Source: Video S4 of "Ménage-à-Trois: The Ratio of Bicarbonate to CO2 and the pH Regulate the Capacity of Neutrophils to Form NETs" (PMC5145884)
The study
The authors isolate neutrophils from the blood of healthy human donors, culture them in media differing in bicarbonate, CO2 and pH, and test whether these conditions affect the formation of neutrophil extracellular traps (NETs), which are released, decondensed chromatin carrying cytoplasmic and granular proteins.

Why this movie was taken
It compares live neutrophils exposed to PMA (10 ng/ml), a chemical known to induce NETs, in RPMI medium under 5% CO2 at two bicarbonate concentrations. Top panel: 0 mM bicarbonate; bottom panel: 48 mM bicarbonate. Both contain PMA; there is no panel without it. Green is Sytox Green (5 µM), a DNA dye that labels extracellular DNA and the nuclei of cells whose plasma membrane is no longer intact. The grey image appears to be transmitted light (not stated). The movie opens with a text card naming the panels. Images were taken every 10 min for 240 min; red numbers are minutes. The red scale bar is 20 µm.

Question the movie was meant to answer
Do cell shape and the Sytox Green signal change over time in PMA-treated neutrophils, and do the two bicarbonate conditions differ?

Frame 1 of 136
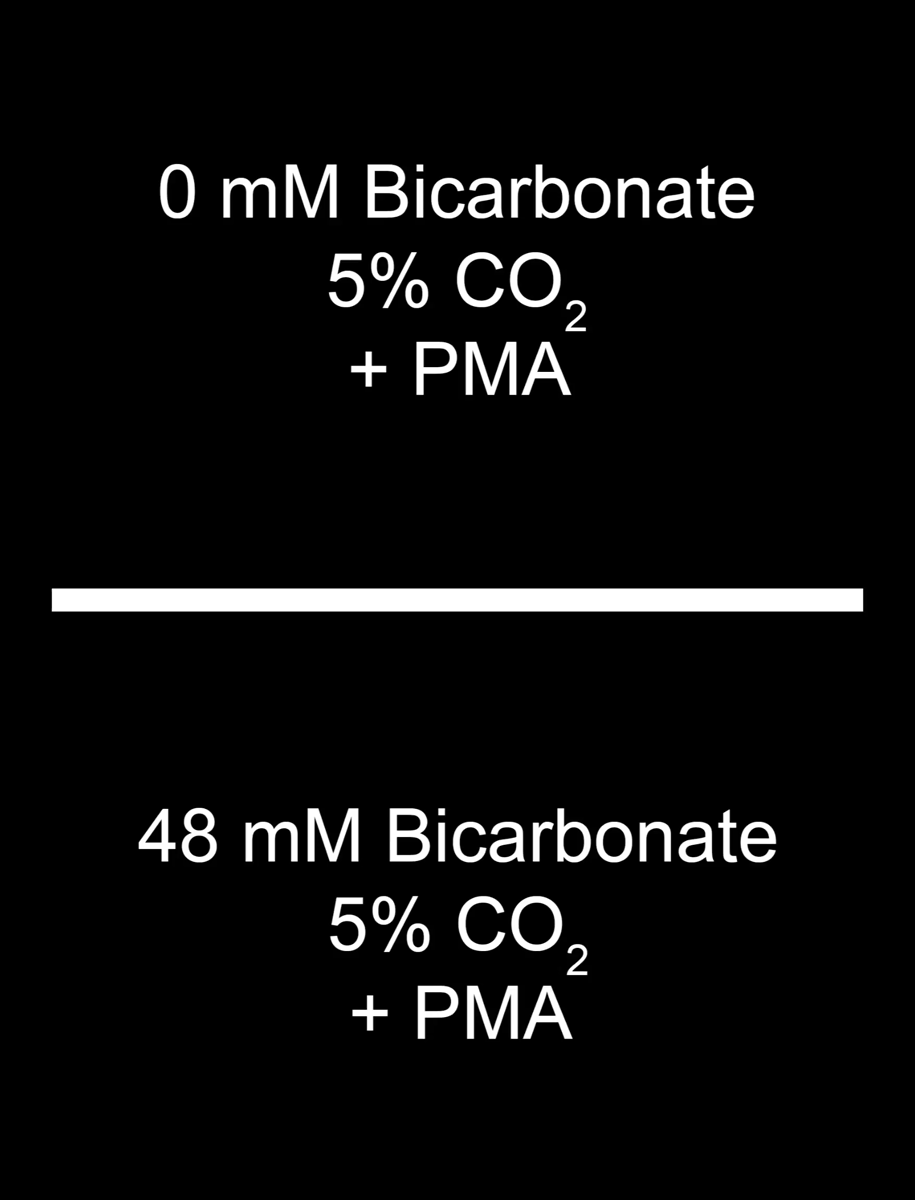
The system is human blood neutrophils, short-lived white cells with a lobed, condensed nucleus and granules packed with proteases and myeloperoxidase. In other work, PMA enters the cell and activates protein kinase C directly, bypassing surface receptors. The NADPH oxidase then assembles and makes reactive oxygen species, granule enzymes such as elastase reach the nucleus, the chromatin decondenses and the lobes are lost. Over a few hours the plasma membrane finally gives way and DNA spills out as a NET. Sytox Green cannot cross an intact membrane, so it reports only the late steps, and its signal alone does not separate a NET from another lytic death; the spread and shape of the DNA must help.

The experiment asks whether bicarbonate alters this program. At a fixed 5% CO2, bicarbonate also sets pH: 48 mM should give roughly pH 7.7, while medium without it should be more acidic unless otherwise buffered. Oxidase activity and the proton efflux that sustains it are pH-sensitive, so any difference could come from either factor.

The opening card only names the two conditions, both with PMA. It shows no cells, so their starting shape and membrane integrity are still unknown.

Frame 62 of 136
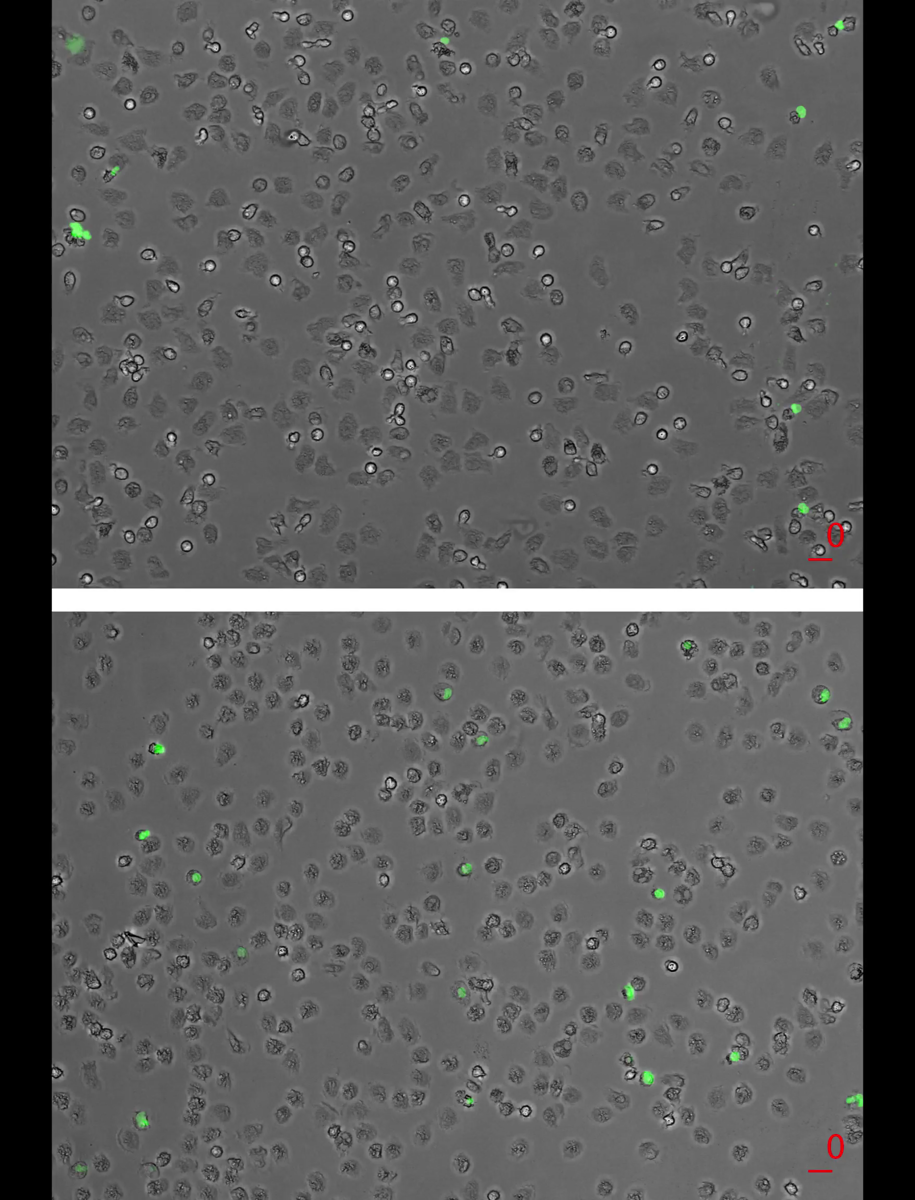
At minute 0 almost all the neutrophils in both media still have an intact plasma membrane. Only about eight cells or clumps without bicarbonate, and roughly twice that many at 48 mM, admit Sytox Green. Their DNA is mostly compact and cell-sized, and PMA-driven NETs normally take hours, so these are probably cells damaged during isolation and serve as the baseline.

The living cells already differ in shape. Without bicarbonate, many have flattened into thin, irregular sheets, some elongated, while others stay small, round and refractile, several with a tail-like extension. At 48 mM most are rounder, more uniform and wrinkled or ruffled, with fewer refractile spheres. Spreading and ruffling require integrin adhesion and actin remodelling, which PKC activation promotes, but attachment to the substrate alone could also produce them. The contrast may reflect pH or bicarbonate acting on adhesion, or different delays between PMA addition and the first image. It does not yet show a difference in NET formation.

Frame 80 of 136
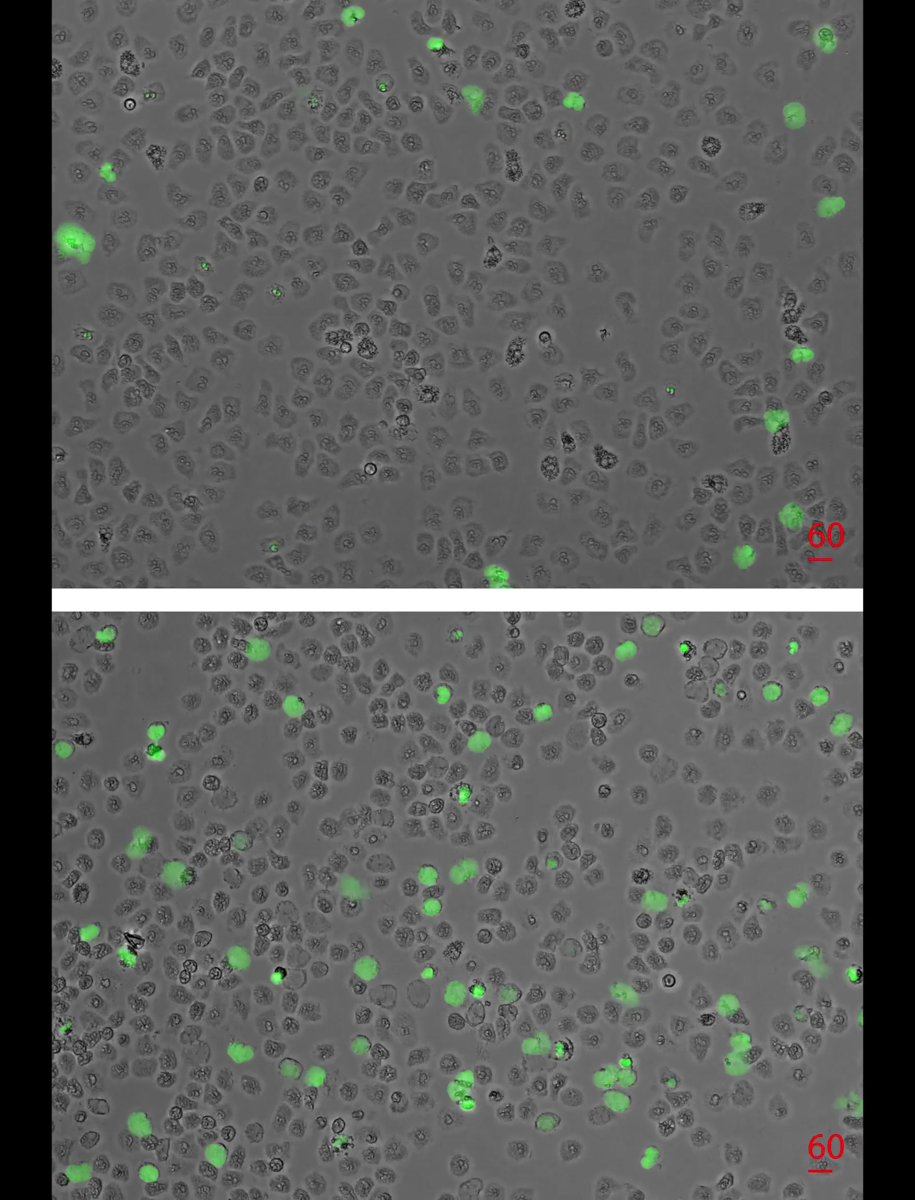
Membrane failure and chromatin swelling are advancing much faster at 48 mM bicarbonate. Sytox-positive cells there rise steadily to about 60, against about 14 without bicarbonate, plus a few flat cells in which only a small, condensed nucleus takes up dye. Many positive nuclei at 48 mM start small and bright, then expand over 20-40 min into broad discs, as the same DNA occupies more volume. In these cells dye entry precedes most of the swelling, unlike the classical order, so this could be proteolysis and histone loss after lysis rather than regulated NETosis. The study's companion movie of the same bicarbonate and CO2 conditions without PMA shows nearly as many positive cells at 48 mM by 60 min (about 50), so much of this early wave probably does not need PMA.

By 60 min, other 48 mM cells have turned smooth, pale and rounded while still unstained or faint. They have probably lost cortical tension and internal structure before rupture, which fits PMA-driven NETosis better.

Without bicarbonate, the refractile cells flatten mostly within 20 min, from about 110 to about a dozen, and most cells become angular sheets with intact membranes. Their initial roundness was therefore largely incomplete spreading. In the PMA-free companion movie many cells in this medium stay elongated instead, so the spreading is probably a PMA response: activation proceeds this far, but the lytic steps lag.

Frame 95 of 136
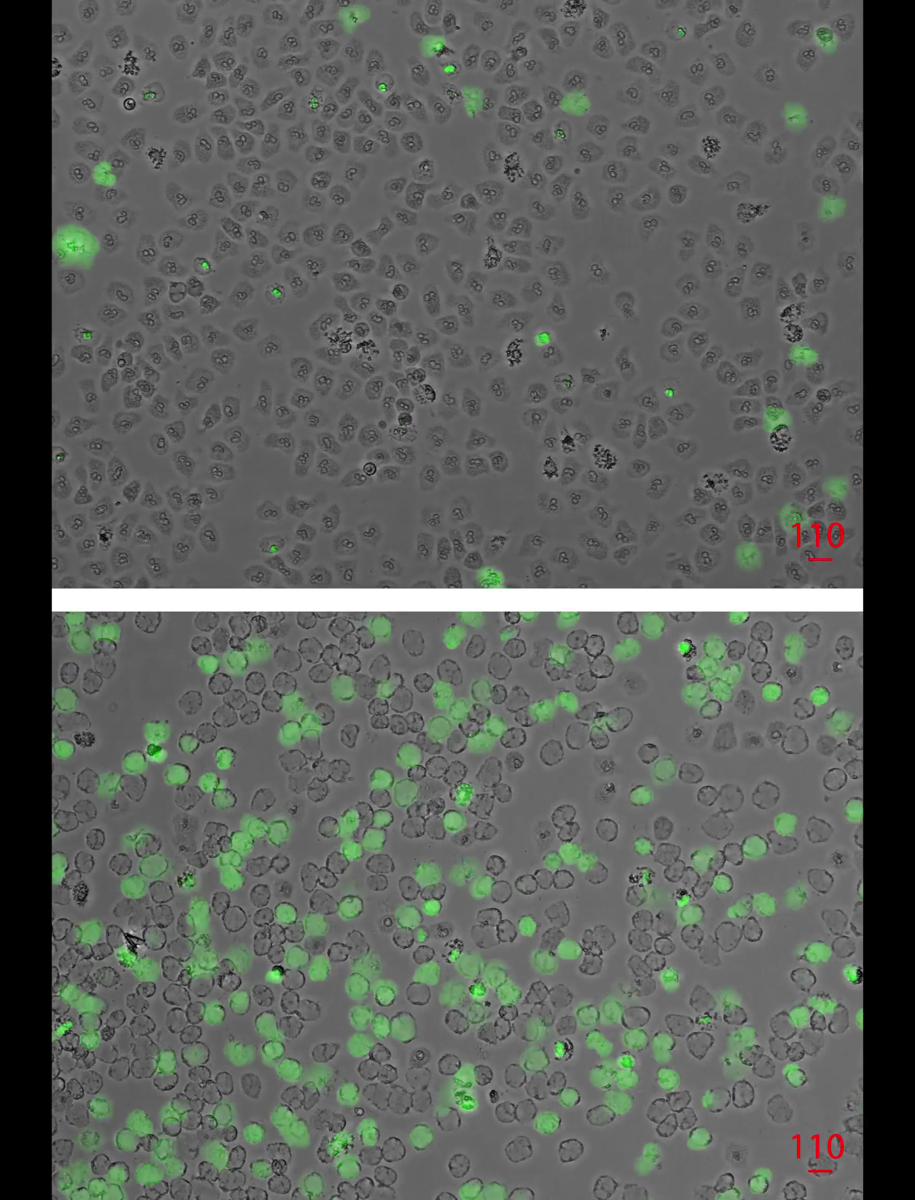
At 48 mM bicarbonate, the neutrophils pass almost together through the intracellular phase of PMA-driven NETosis and begin to lyse. Between about 70 and 90 min most lose their wrinkled surface and visible nuclear lobes, becoming smooth, pale and round with a dark, granular rim. Only then do many admit Sytox Green, mainly from 90 min, taking positives well past 100. The newly stained DNA already fills much of the cell, so chromatin had probably decondensed and pushed remaining cytoplasm outward before the membrane failed. That is the classical order and close to the timing elsewhere, where PMA-treated neutrophils reach full chromatin expansion at about 80 min and rupture at about 115 min (PMC6138659); the cells that swelled after dye entry are an early minority. DNA remains mostly in cell-sized discs or hazy patches, without clear strands.

Without bicarbonate, most cells stay flat and unstained. Their nuclear lobes, already discernible at 60 min, sharpen into two or three small, rounded bodies, perhaps an early chromatin change or simply clearer in thin cells. A few more cells admit dye, including one that had stayed refractile, mostly with compact DNA. The program is strongly delayed or stalled before nuclear swelling, though pH and bicarbonate remain unseparated.

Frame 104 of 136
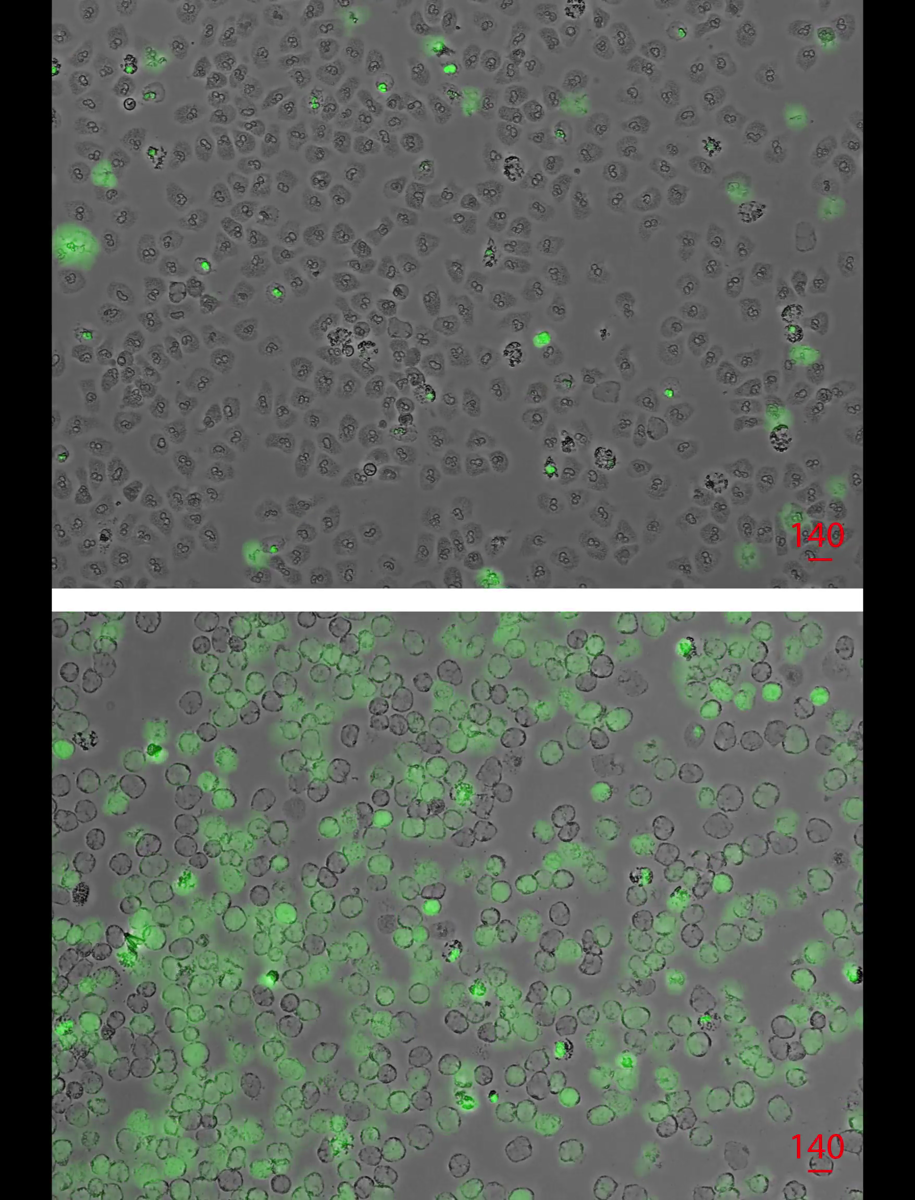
At 48 mM bicarbonate, the neutrophils move from the first ruptures to mass lysis and DNA release. Between 110 and 140 min smooth, rounded cells admit Sytox Green faster than at any earlier time, so stained cells now probably outnumber intact ones, especially where cells are crowded. DNA in the cells that opened first does not stay put: their sharp discs lose roughly half their brightness within about 30 min and merge into haze between neighbours, while many dark cell rims persist. Chromatin is therefore probably leaking through failed membranes as a diffuse cloud, leaving cell remnants behind. This supports NET release better than dye entry alone, although haze from DNA above the focal plane would look similar, and no clear strands are visible. The remaining unstained cells are mostly already round, so they differ mainly in when the membrane fails.

Without bicarbonate, most cells remain flat, lobed and unstained. A few become smooth and pale without visible lobes but still exclude the dye, which favours a strong delay over a complete block in these few. Several coarse, dark-granular cells also begin to take up dye, but only in compact DNA, so they are probably dying in another way.

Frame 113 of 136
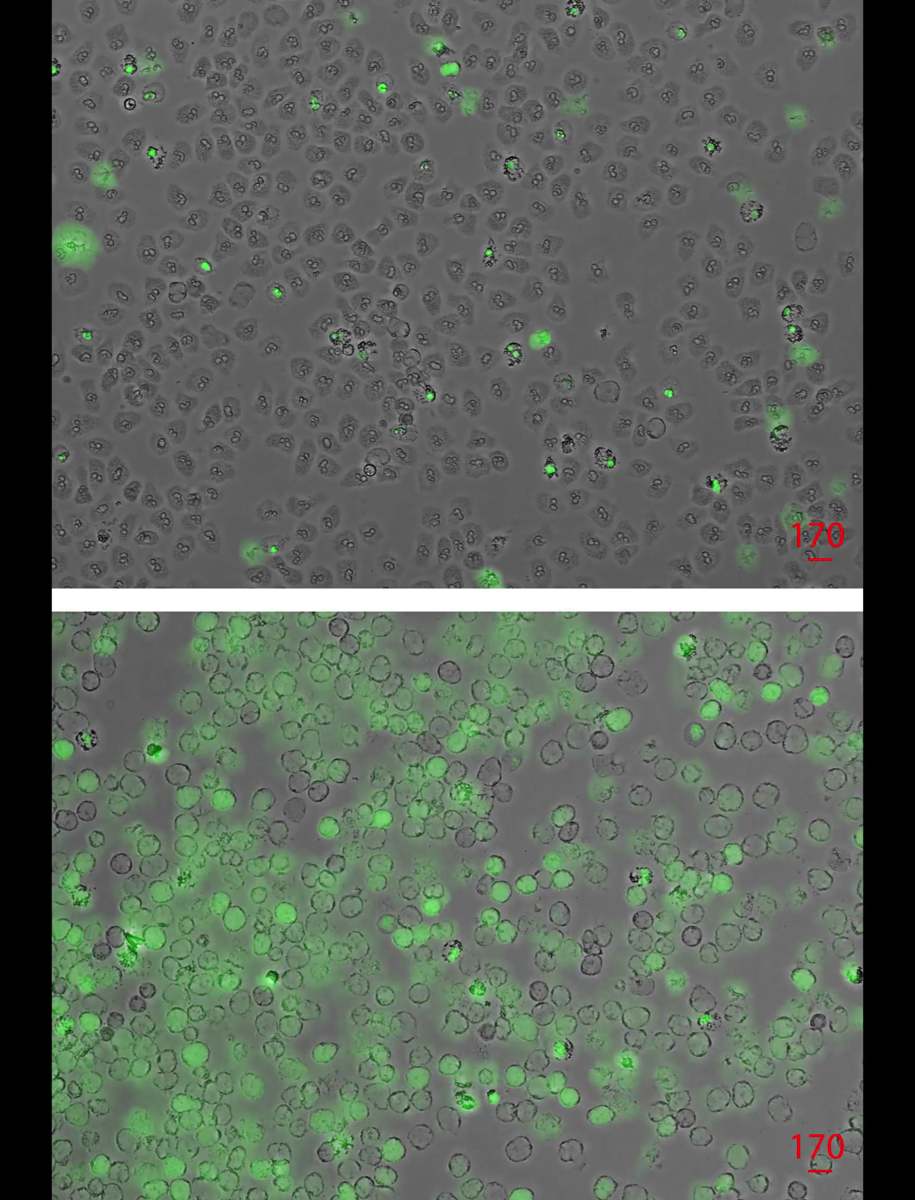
At 48 mM bicarbonate, the neutrophils continue from mass lysis into DNA dispersal. More round cells lose their membrane barrier, and the discs of cells that opened earlier fade as Sytox-positive haze fills the spaces between neighbours, especially where cells are crowded. Many leave thin, pale outlines. DNA is therefore probably escaping and pooling as overlapping clouds, as expected for NETs, although some haze may lie above focus. Many cells opening now behave differently, showing bright, sharp-edged discs of DNA that have not yet spread, beside the faded remnants of earlier ones. Scattered round cells still exclude the dye, so rupture remains asynchronous. Histones and proteases from lysed neighbours might speed it in crowds, but density alone also concentrates the haze.

Without bicarbonate, most neutrophils remain flat, lobed and unstained, and only a few more turn smooth and round. New dye entry is mainly in the coarse, dark-granular cells, nearly all of which are now positive, and their DNA stays compact. They may be contaminating eosinophils or a damaged subset. Only the few smooth, lobeless cells support delayed NETosis.

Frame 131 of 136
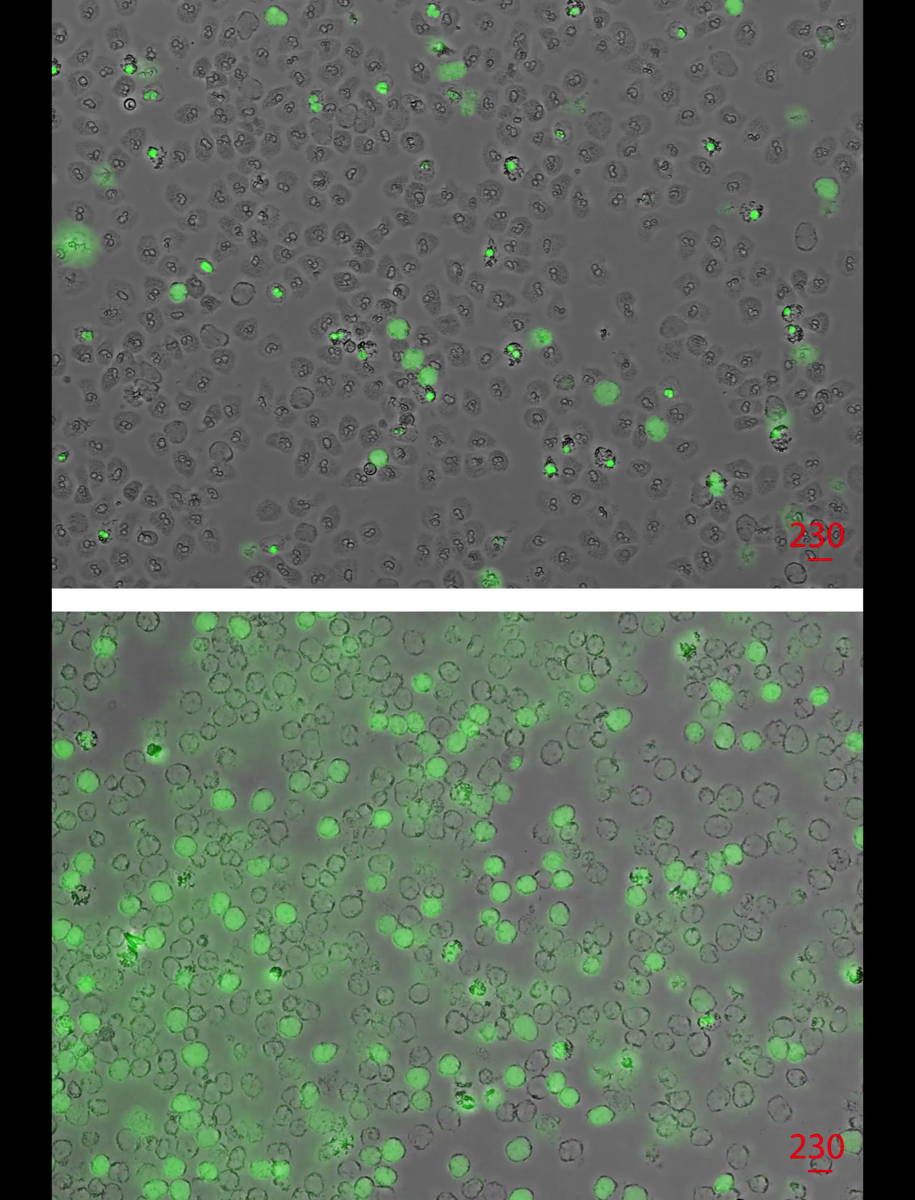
At 48 mM bicarbonate, the neutrophils exhaust the pool of intact cells and reach a plateau. The last dark, dye-excluding round cells lose their contrast, mostly by 200-210 min, as expected when cytoplasm escapes through a failed membrane, and little changes afterwards. Two end states coexist: pale, nearly empty outlines within a more even Sytox-positive haze, and sharp, cell-sized discs of DNA. They largely follow the time of rupture. Most cells that opened at about 90-130 min have lost their discs, whereas most surviving discs opened later, from about 140 min, and many have held their DNA for an hour or more. In these late cells swollen chromatin probably stays held by cell remnants or is incompletely processed, so dye entry overestimates NET release.

Without bicarbonate, a minority now completes the same sequence. Several cells already smooth and lobeless at 170 min admit dye from about 190 min, and their DNA fills broad discs, so chromatin had decondensed before rupture. More cells are turning smooth. This strengthens the case for a delay of roughly 100 min in these cells, but most remain flat, lobed and unstained, and no comparable DNA haze forms.

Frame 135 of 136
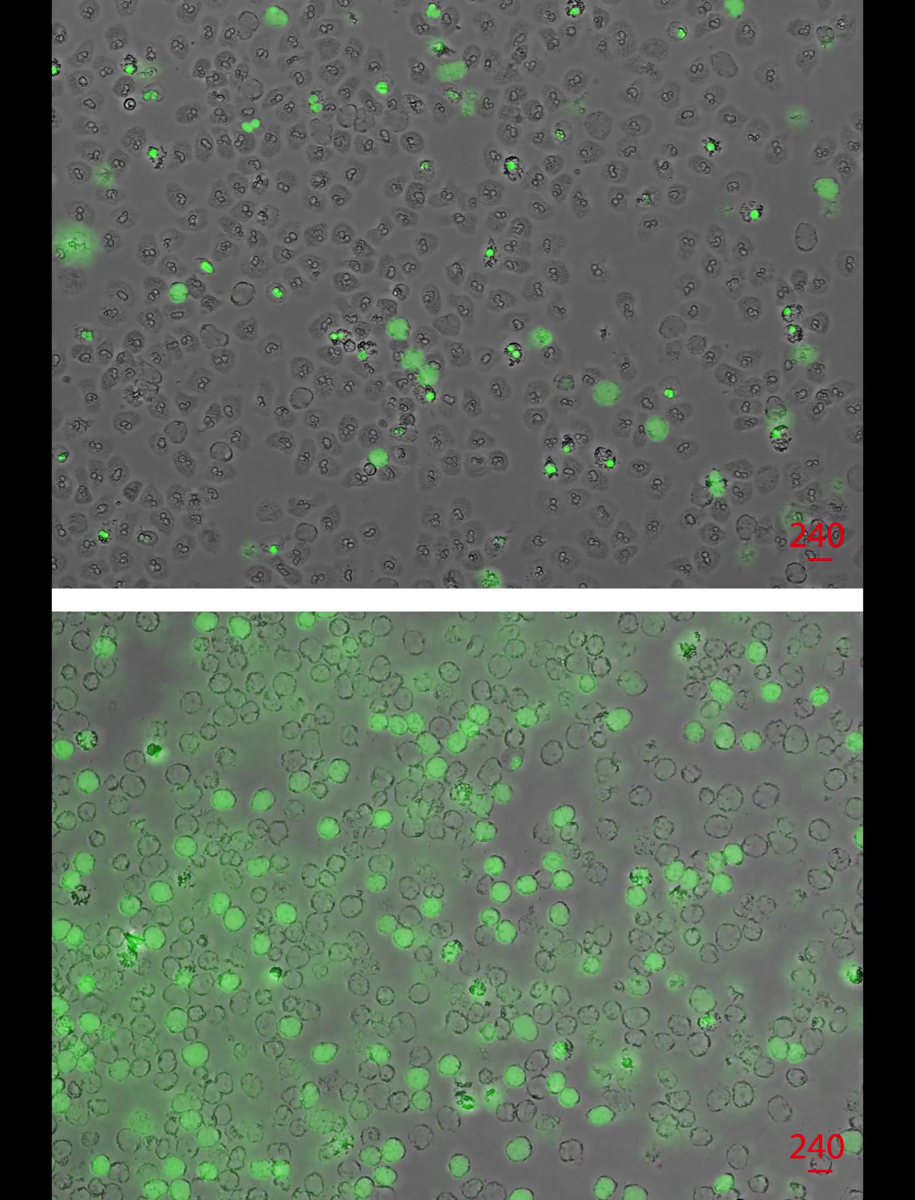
At 48 mM bicarbonate, the neutrophils have reached a stable end state. Over these last 10 minutes the empty cell outlines, DNA-filled discs and diffuse Sytox-positive haze barely change. With almost no intact cells left, there is little to drive further lysis, and the persistent discs suggest that remnants are holding swollen chromatin in place rather than releasing it slowly.

Without bicarbonate, most neutrophils remain flat, lobed and dye-excluding at 240 min. One cell newly admits Sytox Green, but its DNA is compact and apparently still lobed, so its membrane failed before chromatin decondensed. That is probably another form of death, unlike the few cells that swelled first, so late dye entry here is not all delayed NETosis.

Under PMA, lysis thus comes far sooner and in many more cells at 48 mM. The study's companion movie without PMA helps to isolate its part: at 48 mM many cells still become positive by 240 min, but more slowly, with many intact cells left and no spreading haze, so PMA probably adds the near-complete, synchronous lysis and DNA dispersal rather than all of the dye entry. Whether the flat cells are merely slow or truly stalled stays open at 240 min, as does whether pH or bicarbonate itself is responsible.

